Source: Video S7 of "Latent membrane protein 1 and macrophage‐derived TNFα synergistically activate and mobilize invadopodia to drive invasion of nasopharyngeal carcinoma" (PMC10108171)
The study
The authors use cultured nasopharyngeal carcinoma cells carrying Epstein-Barr virus to ask how viral and macrophage-derived factors affect invadopodia, actin-rich membrane protrusions that digest the matrix under a cell. In this paper's live imaging, invadopodia are identified as punctate dots of actin. Cdc42 is a small GTPase; Q61L is its activated mutant form.

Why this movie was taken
To follow living NPC43 EBV-positive cells over time after transient transfection with a control plasmid (top row) or EGFP-Cdc42-Q61L (bottom row). Columns, left to right: LifeAct (red, filamentous actin; the methods list LifeAct-mCherry), EGFP (green; in the bottom row it marks the Cdc42 mutant, in the top row it is presumably EGFP from the control plasmid, not stated), and merge. Not every cell in a field is green, so transfected and untransfected cells can be compared. Time-lapse confocal microscopy; 121 frames. Frame interval and total duration are not stated, and no clock or scale bar is visible in the frames shown.

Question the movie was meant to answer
How do actin organisation and the EGFP signal compare over time between control cells and cells expressing Cdc42(Q61L)?

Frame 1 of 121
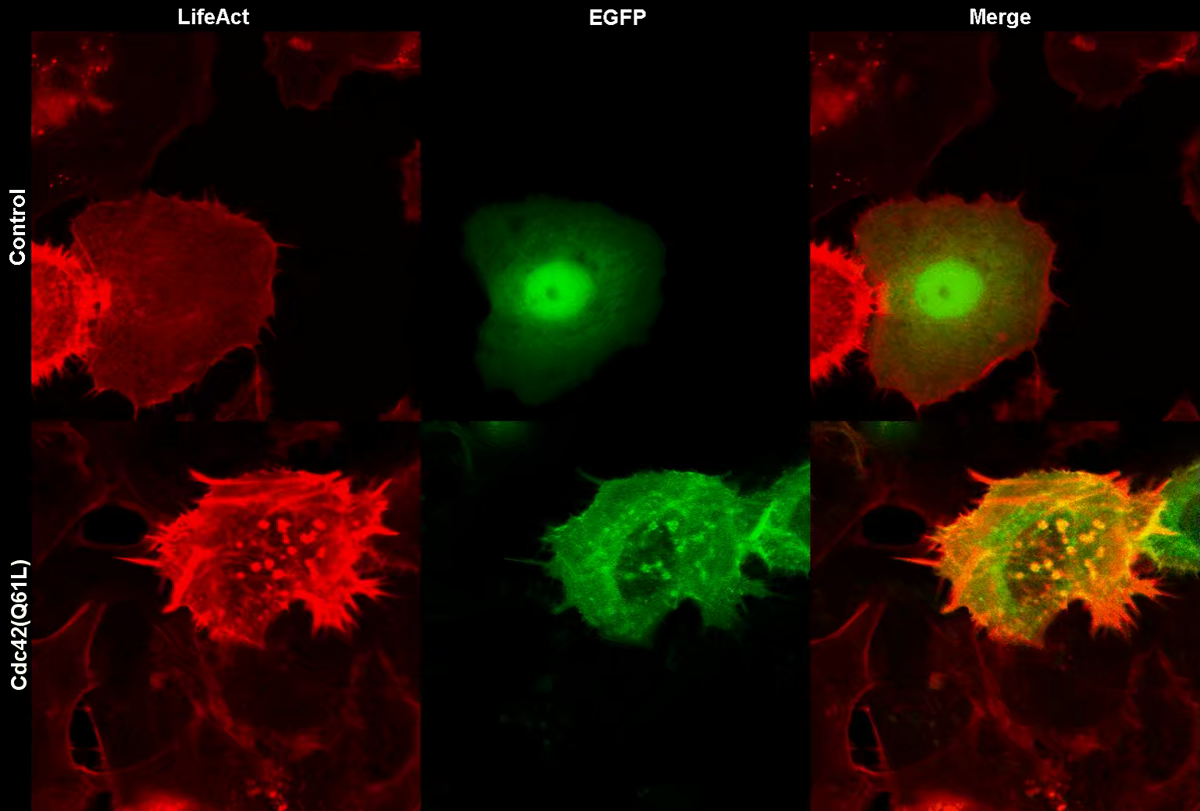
These are nasopharyngeal carcinoma cells whose cortical actin shapes the cell edge and can also be built into invadopodia, matrix-digesting protrusions on the underside. Cdc42 normally cycles between GTP-bound and GDP-bound states. When active at membranes, it is known to recruit N-WASP and Arp2/3 for branched actin, and other effectors for filopodia. Q61L blocks GTP hydrolysis, so the experiment asks what actin does when this switch cannot turn off.

The control cell is well spread, with a thin cortical actin rim, a few short spikes and no clear central puncta. Its EGFP fills the cytoplasm and nucleus but spares the nucleolus, as expected of free, untethered EGFP.

The Cdc42(Q61L) cell is already remodelled: it has thick peripheral spikes, actin bundles along one edge, and roughly twenty actin dots clustered around and apparently beneath the nucleus. EGFP-Cdc42 is low over the nucleus but enriched at the cell edge and in many of these dots, placing the mutant where actin is assembled. They are candidate invadopodia, though matrix digestion is not measured here.

EGFP-negative neighbours mostly have weaker actin, but LifeAct varies between cells: one control-field neighbour is bright and spiky. Some EGFP-negative cells also contain LifeAct specks, possibly vesicles, so dots alone are not proof. Persistence and turnover will help distinguish these.

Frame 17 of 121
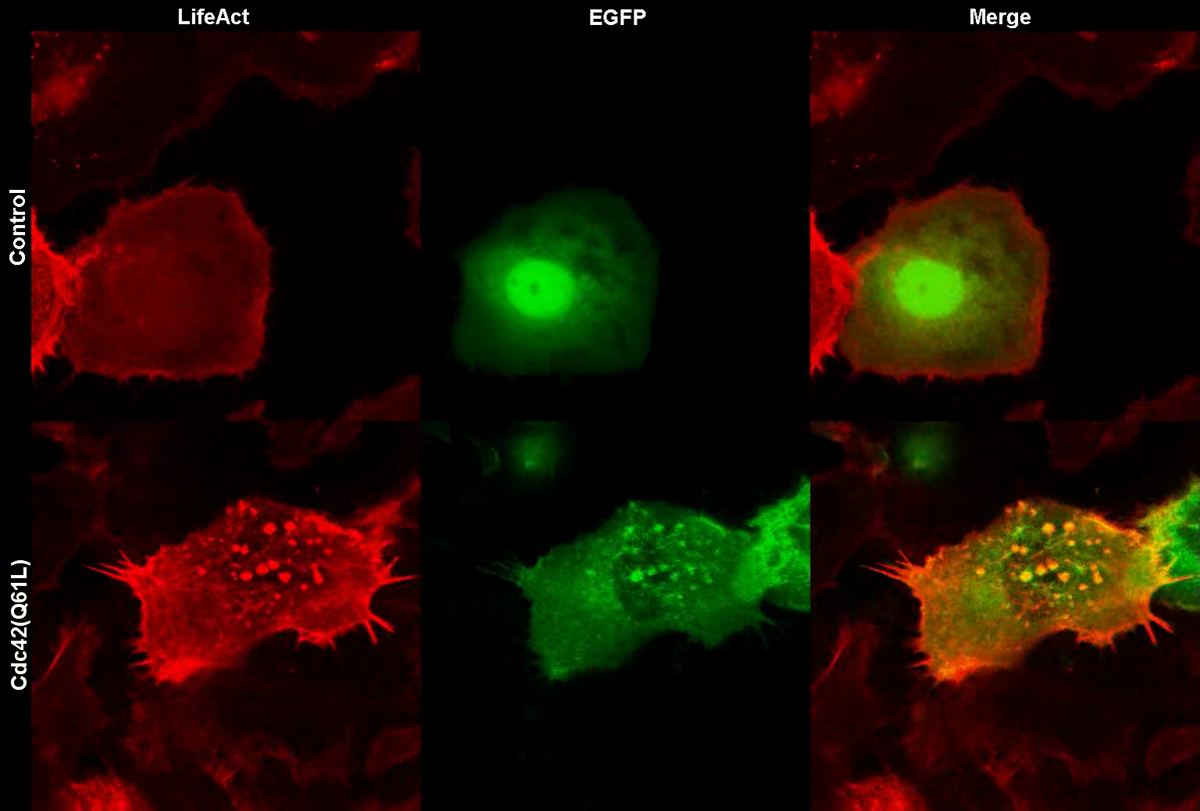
The Cdc42(Q61L) cell keeps its central actin dots while rebuilding its edge, so the two actin populations appear to be controlled separately. The thick bundles along the upper border are gone by frame 9 and that border draws in, while the opposite lower-left side pushes out. Spikes are lost and reformed around the rim, so locking Cdc42 in its GTP-bound form has not frozen the edge. About twenty dots stay clustered around the nucleus, with EGFP-Cdc42 still in many of them. About eleven of the fifteen brightest dots of frame 1 still have a dot at the same place at frame 17, so most hold position although the membrane around them moves. At frame 12 most of the cell dims, probably from a focus change, yet the dots stay bright and the nuclear shadow fades. That fits dots near the underside, as expected of invadopodia, and their fixed positions argue against fast-moving vesicles.

The control cell is motile too: its lower margin indents where a dim EGFP-negative neighbour pushes in, then refills by frame 14. It forms no comparable dot cluster, and its EGFP stays diffuse.

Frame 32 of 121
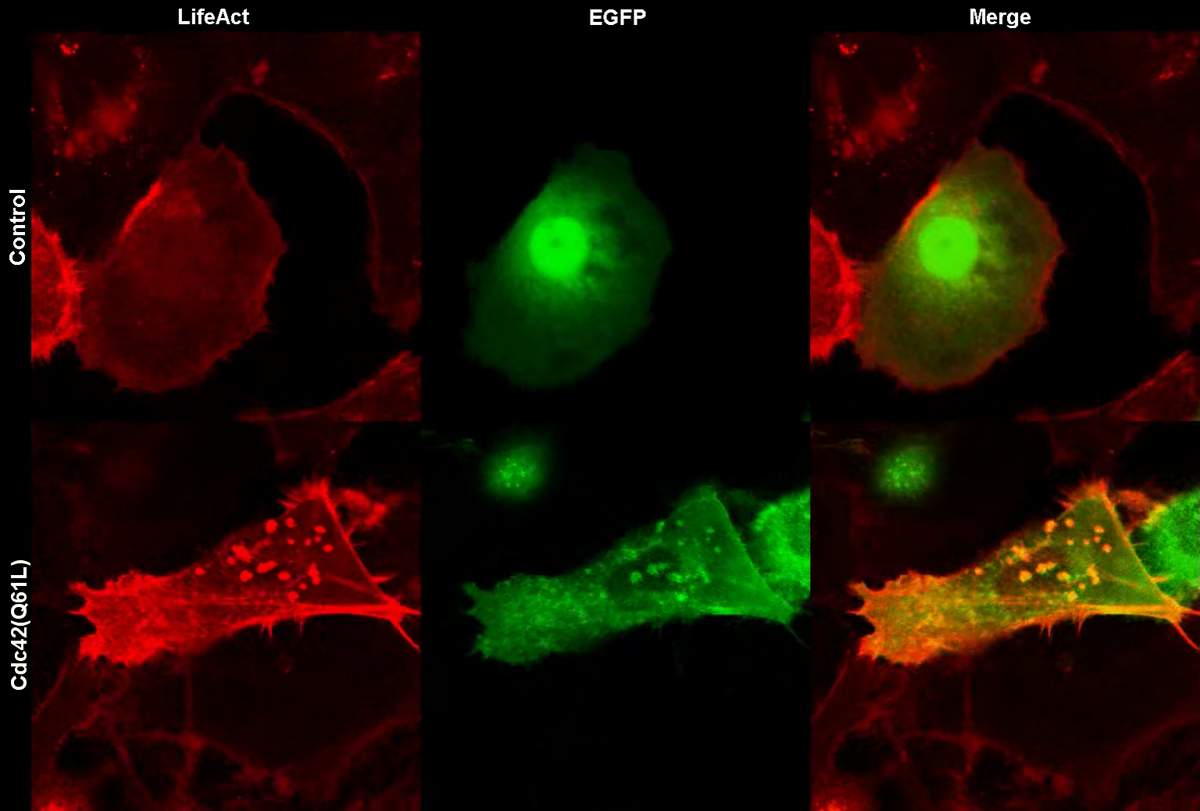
The Cdc42(Q61L) cell reorganises from a broad sheet into an elongated, tensed shape, yet its central actin dots survive. From frame 19 onward long actin bundles appear across the body and lower margin. By frame 32 they converge on the right-hand tip, and a straight edge spans two corners where the cell faces its EGFP-positive neighbour. Such edges usually mean actomyosin pulling between adhesions, so contraction probably accompanies assembly here, though myosin is not labelled. A spiky protrusion builds on the upper side through frame 29 and resolves into one of those corners, while the lower-left lobe narrows and its longest spikes shorten. Roughly fifteen prominent dots remain, many still holding EGFP-Cdc42, which strengthens the case for long-lived, possibly anchored structures over vesicles.

The control cell also moves: its nucleus and upper margin advance, and its side peels from the bright EGFP-negative neighbour by frame 27, then spreads back. Motility thus proceeds without a dot cluster, and EGFP stays diffuse.

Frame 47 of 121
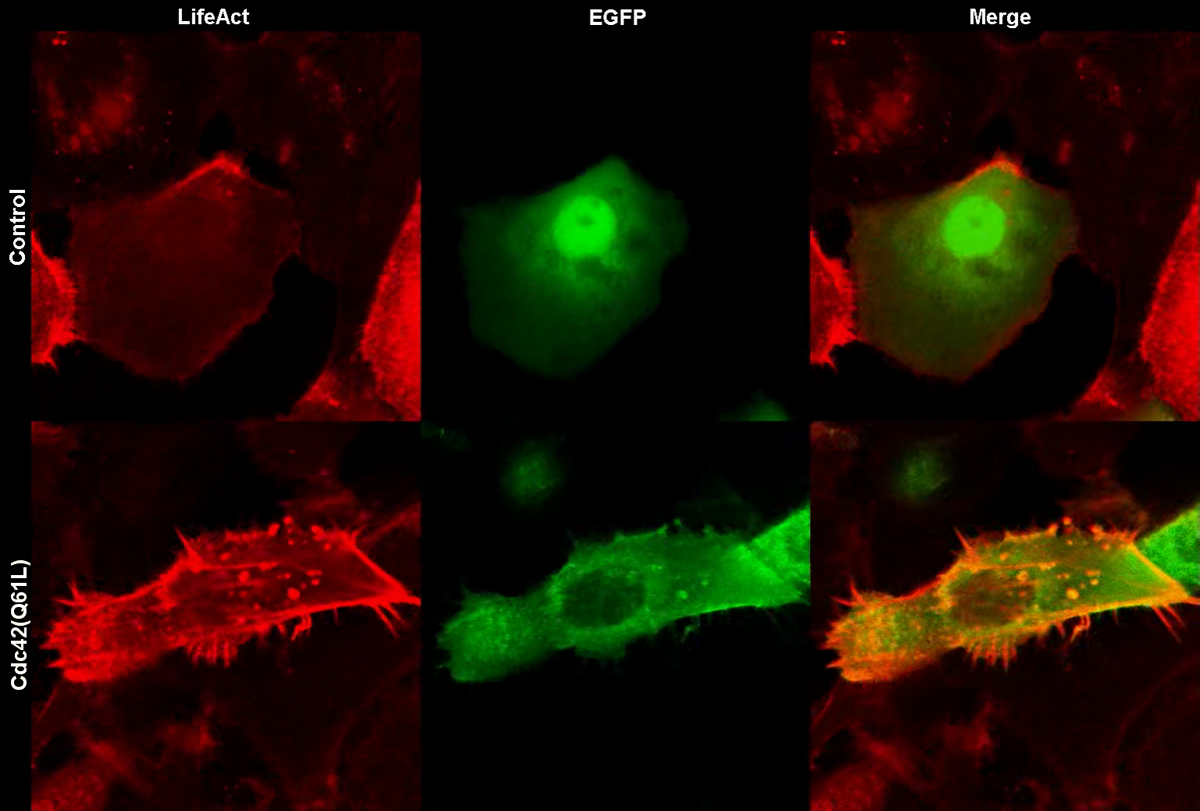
The Cdc42(Q61L) cell keeps part of its actin dot cluster in place while its edge is rebuilt around it, which strengthens the case for anchorage to the matrix. About half of the brightest dots of frame 32 are still at the same spots at frame 47. The tall corner beside its EGFP-positive neighbour draws in by frame 39, leaving several dots almost at the new upper margin. A spiky lobe pushes out below by frame 37 and collapses by frame 45, leaving a comb of spikes that could be retraction fibres or filopodia. The EGFP-poor nucleus now lies mostly to one side of the dots, so they do not simply travel with it. Fewer dots are prominent and their EGFP-Cdc42 is weaker. Some of this is probably real turnover, but the nuclear shadow sharpens abruptly between frames 36 and 37, suggesting a higher focal plane that would also dim basal structures.

The control cell broadens and its nucleus advances as the gap to a dim EGFP-negative neighbour partly closes. Actin thickens at its leading corner, but no dot cluster forms and EGFP remains diffuse.

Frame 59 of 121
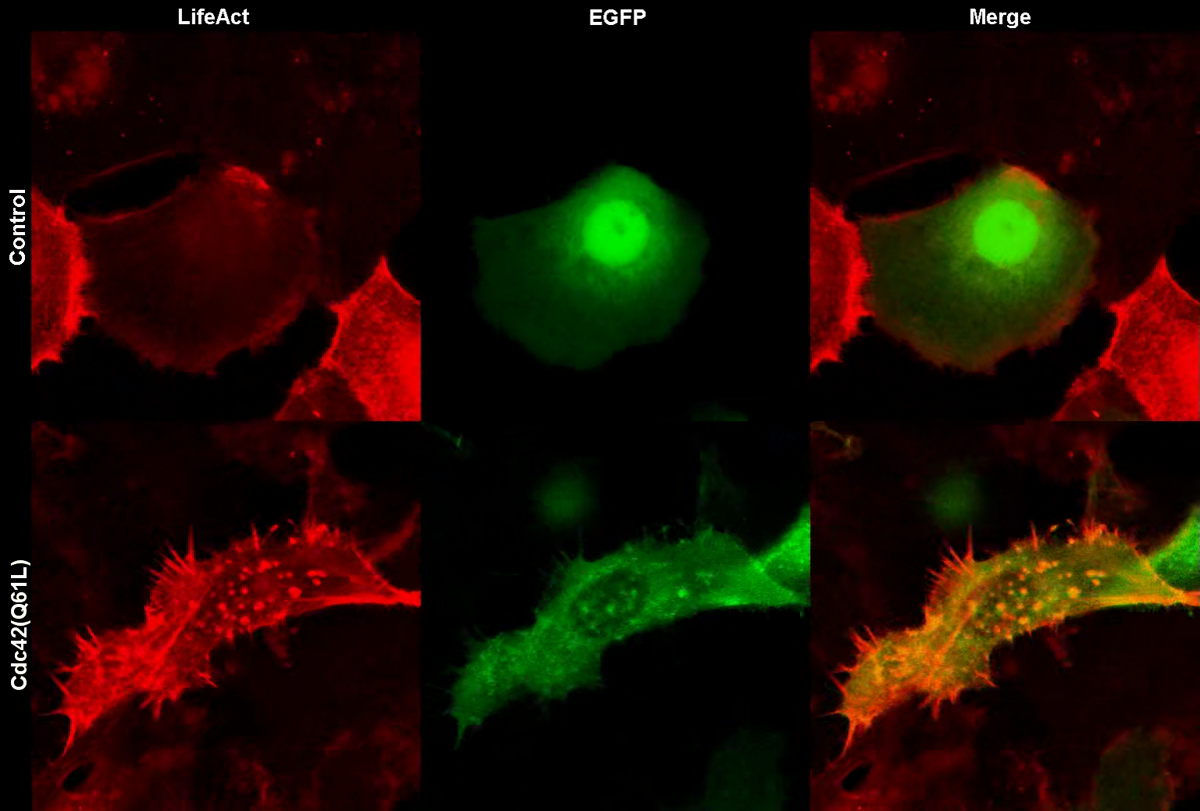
The Cdc42(Q61L) cell is probably building new actin dots beneath its nucleus while older, larger ones persist just beside it. Small dots, some carrying EGFP-Cdc42, emerge within the nuclear shadow from about frame 51 and number roughly twenty across the cluster by frame 59. Several are visible at frames 53-55 while the shadow is still clear, so focus alone is an incomplete explanation; a lower plane probably adds to their brightness by frame 57, when the shadow fades. Most lie at sites that held no bright dot at frame 32, so the cluster is refilled by new dots rather than by the old ones returning.

The edge turns over faster. An upper protrusion grows by frame 51 and withdraws by 57, leaving dots at the margin again, while a lower lobe swells to frame 55 and then largely collapses. Long spikes then fringe the upper-left side, consistent with filopodia or retraction fibres.

The control cell peels from its dim upper neighbour, opening a gap by frame 51 that widens to frame 59, and its opposite side advances. Its EGFP stays diffuse and no dot cluster forms.

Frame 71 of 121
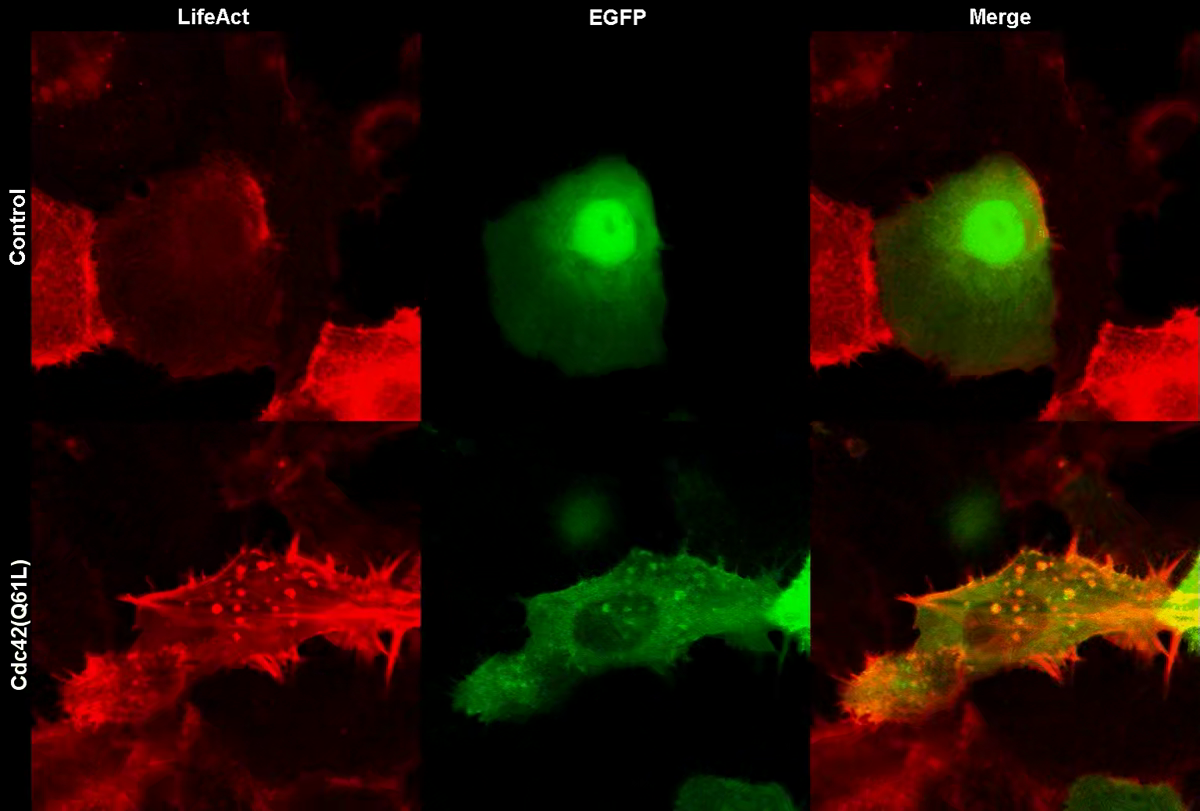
The Cdc42(Q61L) cell again gathers actin into a tension-like cable without dismantling its main dots, so the two kinds of actin structure coexist in one cell body. A long bundle extends inward from the right-hand junction from about frame 62. By frame 66 it crosses the cell to a sharp left corner, where the spike fan of frame 61 has been reduced to a point, and it is still there at frame 71. This suggests contraction between adhesions, probably by myosin. The lower-left lobe becomes blunt, while thick spikes appear near the junction.

About a dozen large dots persist, several with EGFP-Cdc42, but many small ones beneath the nucleus fade by frame 67. They may have disassembled or been short-lived precursors, though the sharper nuclear shadow again suggests a focus shift. Large dots staying bright inside that clear shadow make their exact depth less certain.

The control cell's upper gap closes by frame 63, and its right side then draws in and straightens beside a dim EGFP-negative neighbour. Actin lines the edge near its nucleus, but no dot cluster forms.

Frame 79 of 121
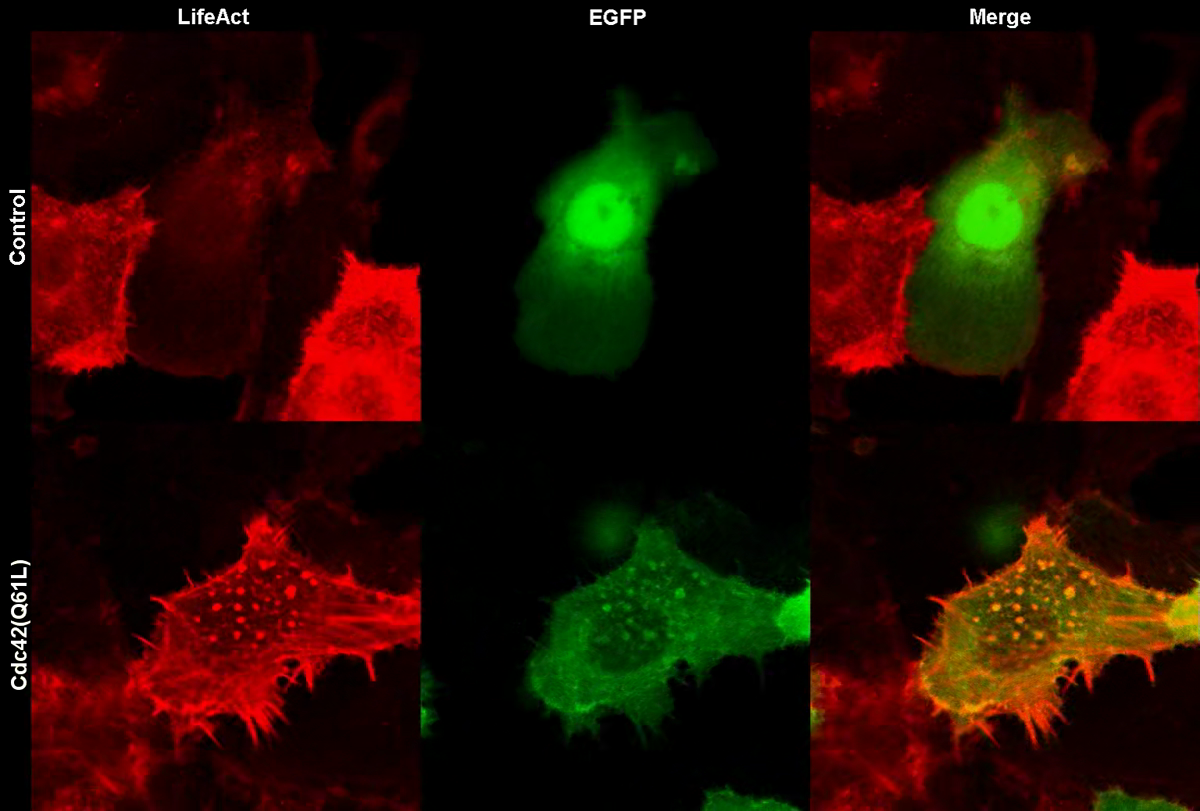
The Cdc42(Q61L) cell switches from a cable-braced shape back to spreading, while its main dots again outlast the change. The cable to the left corner is lost between frames 72 and 74, just as a spiky upper protrusion appears; bundles remain only near the right-hand junction. The protrusion then narrows to a corner, and the lower-left lobe shrinks to a spiky stub by frame 76 before a broad, spike-fringed margin replaces it by frame 79. Reduced tension may have permitted spreading, but the order does not prove it. Small dots reappear beside the large ones, bringing the cluster to about twenty-five, many with EGFP-Cdc42. Renewed assembly is plausible, though the fainter nuclear shadow again allows a lower focal plane.

The control cell polarises: from frame 74 it pushes out a lobe that forks, while its body narrows. One small patch there is bright for both EGFP and actin, probably a thick ruffle holding more cytoplasm, rather than an invadopodial cluster.

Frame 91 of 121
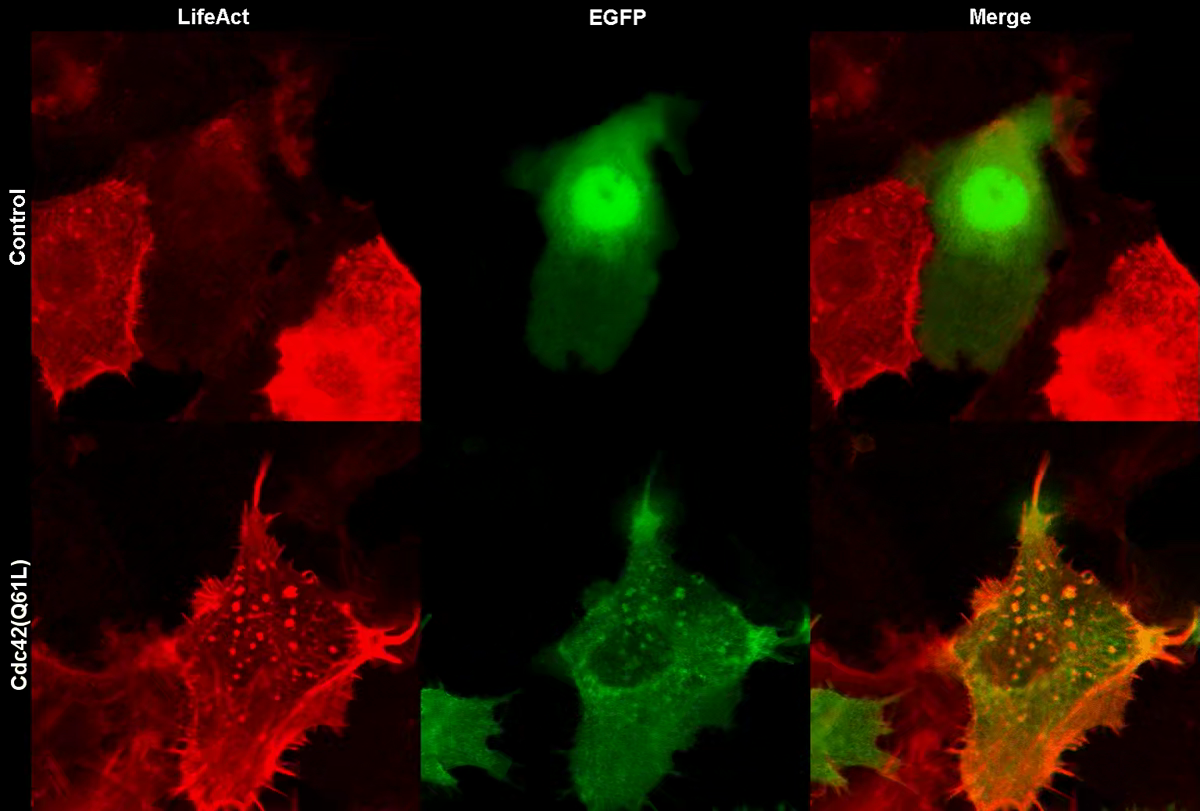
The Cdc42(Q61L) cell redirects its protrusions while keeping a cluster of about twenty-five actin dots. Its upper corner withdraws by frame 85, leaving dots and knobbed stalks along the new margin as if they were held in place while the membrane retreated. A lobe extends downward over the same period. From frame 87 spikes gather into a new upper protrusion, which narrows by frame 91 to one long process, probably bundled filopodial actin. It carries EGFP-Cdc42, but part of the glow there comes from a separate, rounded EGFP-positive body, probably an out-of-focus cell or fragment, that the process grows into. The broad bundles near the right-hand junction gather into a single cable along the lower flank, and the contact thins to curled prongs, probably as the EGFP-positive neighbour pulls away.

At frame 91 the nuclear shadow is sharp, yet small dots remain within it, so a clear shadow does not by itself place the focus above the dots.

The control cell's fork merges and its bright patch vanishes by frame 80, supporting a transient ruffle. The resulting lobe lengthens to frame 86 and then draws back, and the trailing edge notches by frame 91. EGFP stays diffuse and no dot cluster forms.

